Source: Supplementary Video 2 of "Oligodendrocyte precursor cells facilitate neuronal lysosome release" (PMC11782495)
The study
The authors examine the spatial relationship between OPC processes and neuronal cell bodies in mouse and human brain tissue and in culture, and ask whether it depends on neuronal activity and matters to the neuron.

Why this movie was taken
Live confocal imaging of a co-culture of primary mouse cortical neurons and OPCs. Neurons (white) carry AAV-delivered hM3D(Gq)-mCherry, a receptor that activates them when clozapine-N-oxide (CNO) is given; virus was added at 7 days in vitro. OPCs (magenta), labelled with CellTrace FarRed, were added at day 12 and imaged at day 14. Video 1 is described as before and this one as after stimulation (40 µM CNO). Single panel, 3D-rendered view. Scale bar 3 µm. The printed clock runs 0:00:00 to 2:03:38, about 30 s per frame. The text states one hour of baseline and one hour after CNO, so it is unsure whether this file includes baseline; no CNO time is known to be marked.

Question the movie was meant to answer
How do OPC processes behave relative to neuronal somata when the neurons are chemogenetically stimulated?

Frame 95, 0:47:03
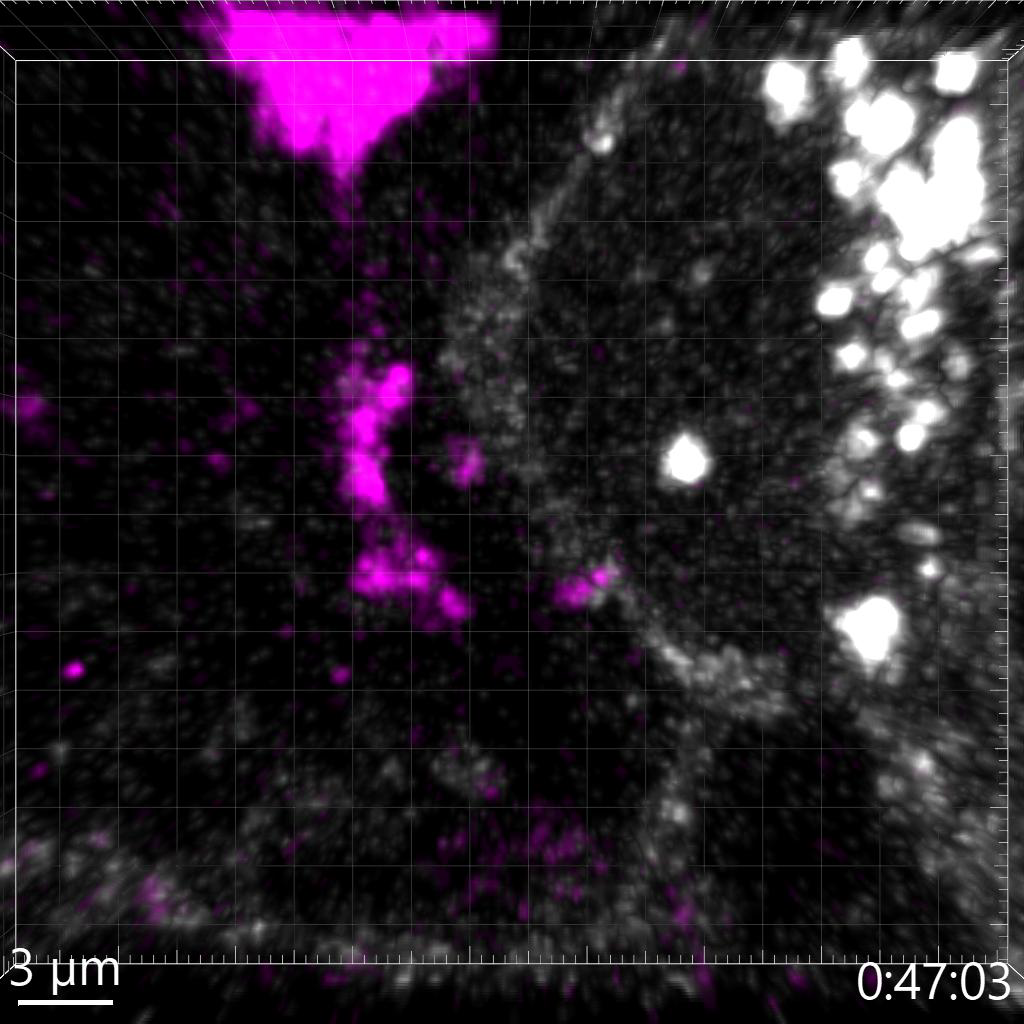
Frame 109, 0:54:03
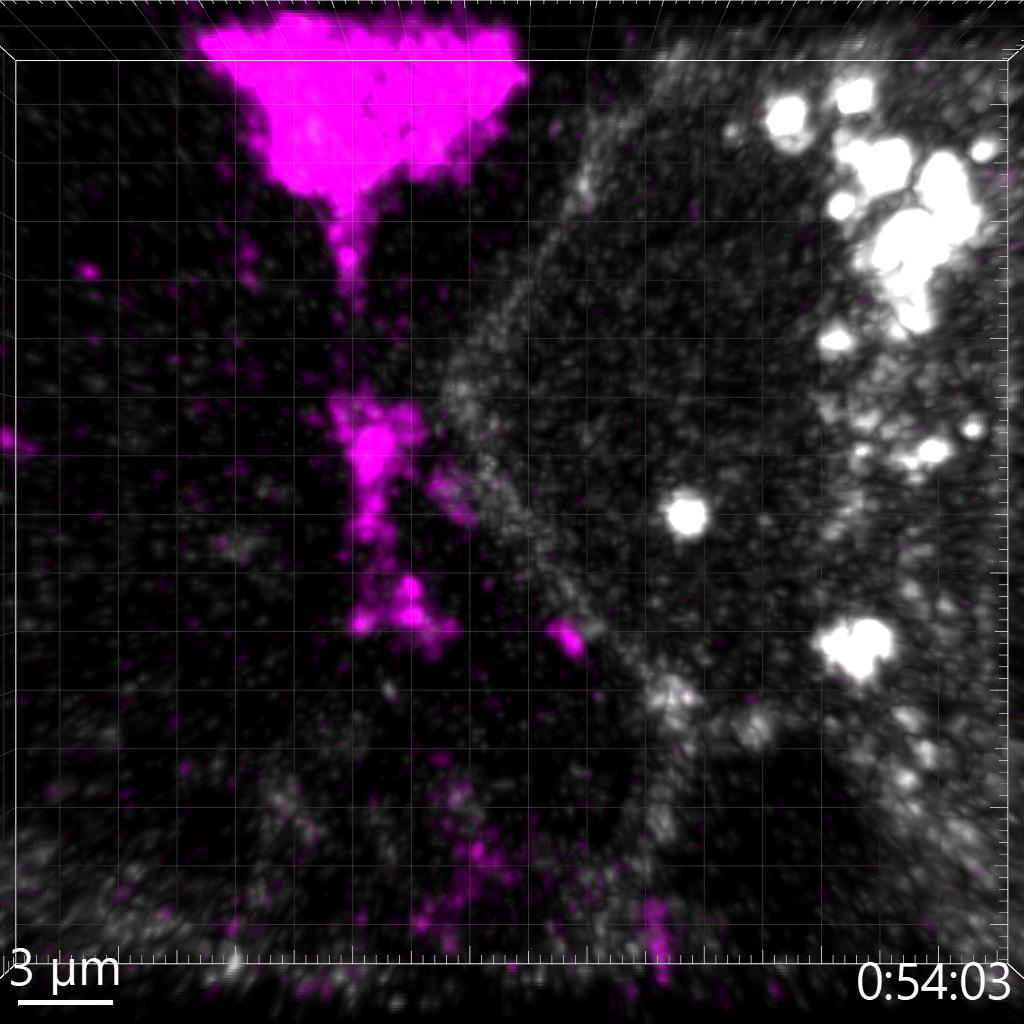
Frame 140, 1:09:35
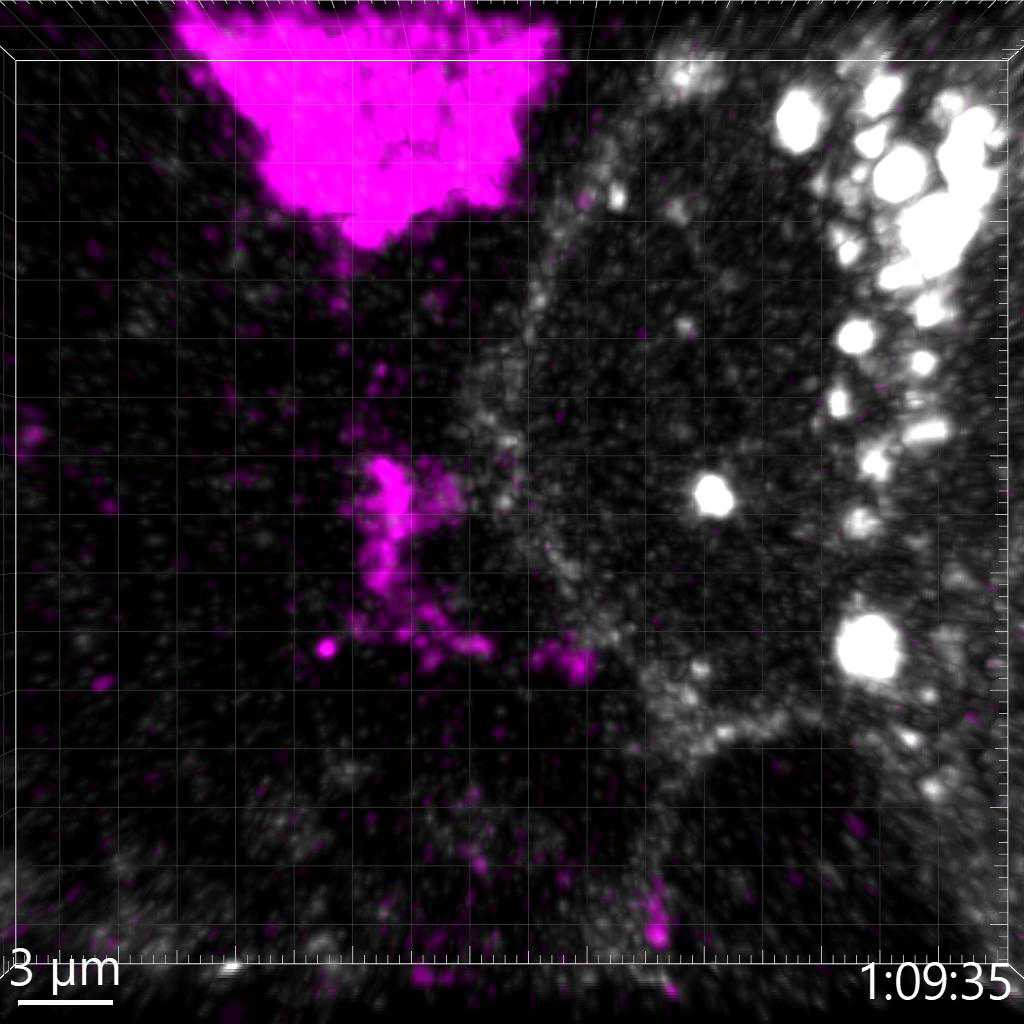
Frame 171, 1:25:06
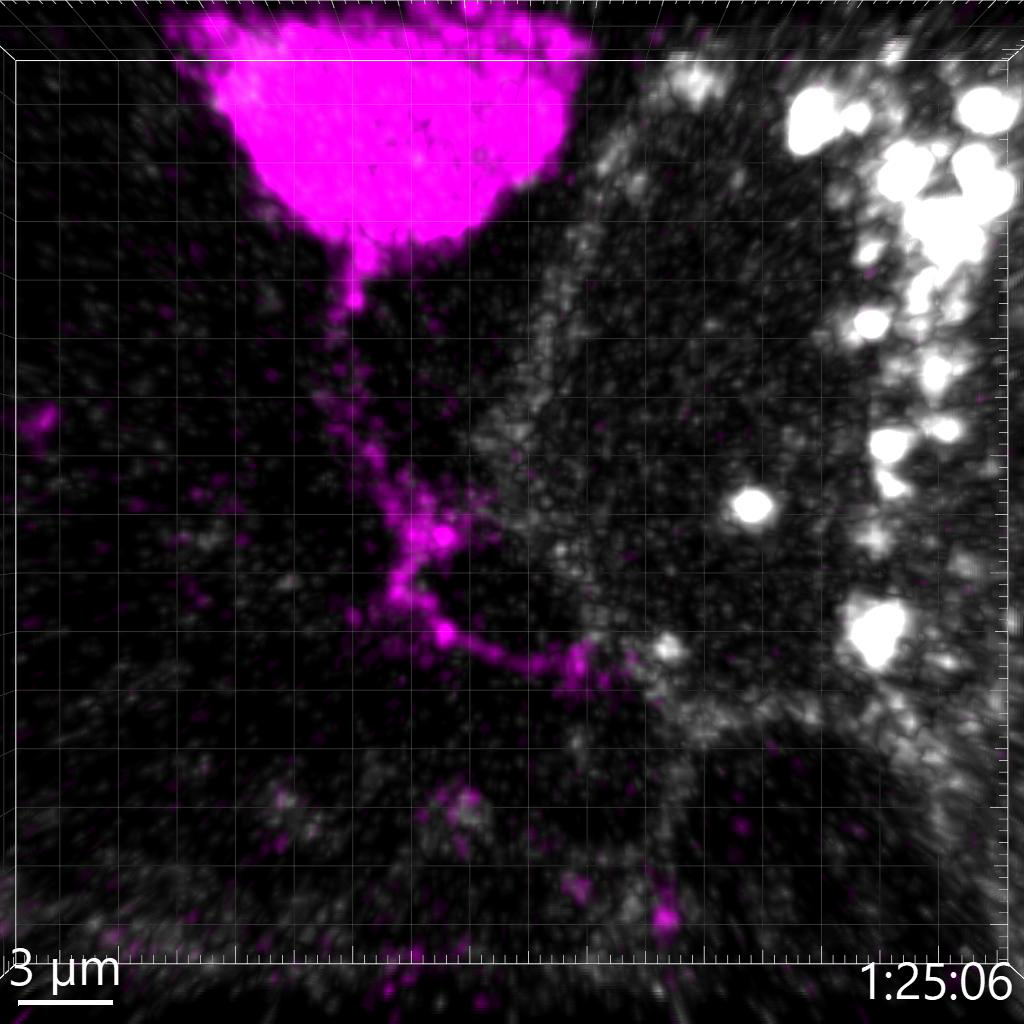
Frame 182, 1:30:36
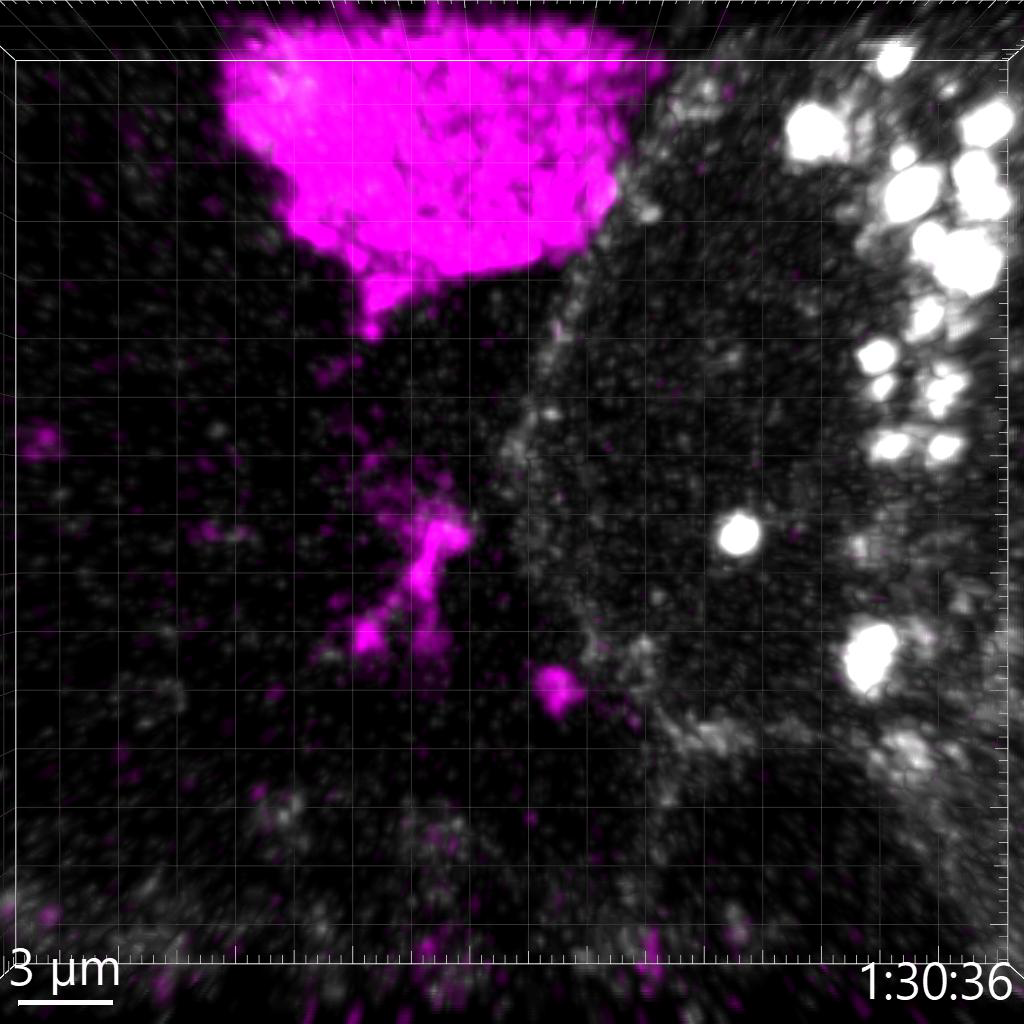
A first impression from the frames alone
The OPC probably brings its cell body to the neuron, as if a probing process scouted first and the body followed. Seen: the thin process probes, withdraws and breaks into lumps. Meanwhile the thick CellTrace mass grows in view (about 22 to 113 µm² in the notes), advances in steps around 0:47-0:54 and 1:25-1:31, and from 1:30:36 lies against the soma outline with no resolvable gap until 2:03:08. Its far flank moves the same way, so it translates as well as spreading. Known: migrating glia and neurons can send out a leading process and then translocate the body. Inference: a fine process contact may be an early stage that turns into body apposition, a satellite-like position, so process-contact counts could miss the lasting outcome. The mass enters from the edge of the view, and depth drift may exaggerate its growth. CNO dependence is untested here.

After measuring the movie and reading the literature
A glial cell body settles beside a neuron
In one culture, a thick, cell-body-like part of a glial precursor cell came to lie against one neuron's cell body; whether it crawled, spread or rose into focus is unsettled, and nothing tested shows that its thin probing process led it there.

First, what is missing: no nuclear marker, deep stack, unprobed neuron or vehicle control exists in these files, so neither body translocation nor scouting by the process can be tested. Everything below concerns one pair of cells, 1 of 1, and none of the four other movies opened repeats it.

Oligodendrocyte precursor cells touch neurons with fine processes, and the source paper counts those touches. Here the thick part of the precursor also reaches the neuron. The magenta mass at the top edge grows from about 25 to 113 µm². Its gap to the soma outline, after widening to about 6 µm near frame 100, falls to nothing measurable from about frame 180 (seen). Lasting growth steps do not fall on dips in grey-channel similarity, which argues against sudden refocusing but not slow drift.

Several measurements weaken the idea of travel. The far flank shifts only 1.1-2.1 µm net, against a neuronal-field drift of 1.3-1.4 µm, or 2.5 µm by the whole-field estimate. The lower edge descends about as far as one neuronal bead. Both flanks clearly move together only between about frames 130 and 210. The soma edge recedes 6.7 µm, much of it before contact. The imaged stack is 2-5 µm deep, and one neuronal branch dims as the mass grows, although the basal neurite changes less. Depth change remains a serious rival.

Video 1 shows the same pair before CNO. The gap already closes by about 2 µm in 53 min, at a rate like that afterwards, although the early Video 1 gap may be overestimated by about 0.5 µm and the flank there is a process base. Enlargement and docking appear only in the after-CNO file, so a CNO contribution is not excluded. In Video 5 a gap of about 1.5 µm opens beside an OPC body, with fading.

Scouting has only order in time for it. By eye, the body docks 10-14 µm from where the process touched, and arrives sideways.

Fig. 1K shows this very pair, with the growing mass visible but unremarked, and stops at 2400 s, long before docking. The passages read treat only processes. Precursor somata are frequently neuronal satellites in electron microscopy, and precursors migrate by leading process and somal translocation at comparable speed. What is left as new is one live example of a probable precursor body reaching a neuron.

Verdict: apposition is seen. Its cause is inferred: most likely ordinary slow movement or spreading, possibly exaggerated by depth change.

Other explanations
(a) Mainly slow depth drift or tilting into the slab (about 0.35). For: stack only 2-5 µm at 1 µm steps; non-rigid soma outline change before contact; one tracked neuronal branch dims 43 to 22 as the mass grows (rho -0.88). Against: tracked basal neurite changes less (about 35 to 27-32, rho -0.48; late positions sit at the search limit), no jump at growth steps, bead cluster stays in view.
(b) Process scouts, body follows to that site (about 0.1, overlapping with the best reading). For: process precedes body in 1 of 1 pair; OPC leading-process migration is known. Against: body docks about 10-14 µm, by eye, from where the process met the soma, arrives sideways, and part of the process stays behind. No unprobed neuron was available for comparison, so the test cannot be run.
(c) CNO causes docking: untestable here (no vehicle or receptor-negative control). Approach exists at baseline, but enlargement and docking were seen only in the after-CNO file (1 pair), so a contribution is not excluded.
(d) Neuron comes to the OPC: against, its upper edge recedes.
(e) Display change: growth is gradual within one file; Video 1 is dimmer, so areas are not compared between files.

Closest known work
PMC9889886 (opened), nearest for the end state: EM of mouse visual cortex; OPC somata are frequently satellites of neuronal somata. Static; no arrival.
PMC13542502 (opened), nearest for mechanics: live OPCs migrate with leading-process extension, swelling and somal translocation, and neuroblast contact speeds them. Migrating neuroblasts, not mature somata; no settling.
PMC5307324 (opened): introduction states NG2 glia are frequently close to neuronal cell bodies.
PMC11773302 (opened): OPCs contact dopaminergic somata in fixed tissue.
PMC4866043 (abstract only): satellite oligodendrocytes.
Left as new: one live, edge-cropped example of a probable OPC body reaching apposition with a cultured neuron. Not found in my searches, which cover open abstracts only.

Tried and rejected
Rigid field drift: 1.3-1.4 µm in x (whole-field estimate 2.5 µm) is well below the right-flank movement but covers much of the net left-flank movement. Phase correlation recovered a known (2,3) px shift as (0.8, 2.45) in the main movie, so I used block matching, which had no known-shift control; patches disagree where cells deform. Sudden focus jump: no similarity dip at growth steps, but I had no real focus jump to show the test would catch one, and slow drift escapes it. Fixed-box neurite dimming (rho -0.87) as proof of depth drift: withdrawn after tracking. Neuron pushed aside by OPC: not the sole cause, since much of the edge shift came before contact. Video 5 retreat: OPC signal also falls from 193 to 78, so it is not a clean counterexample.

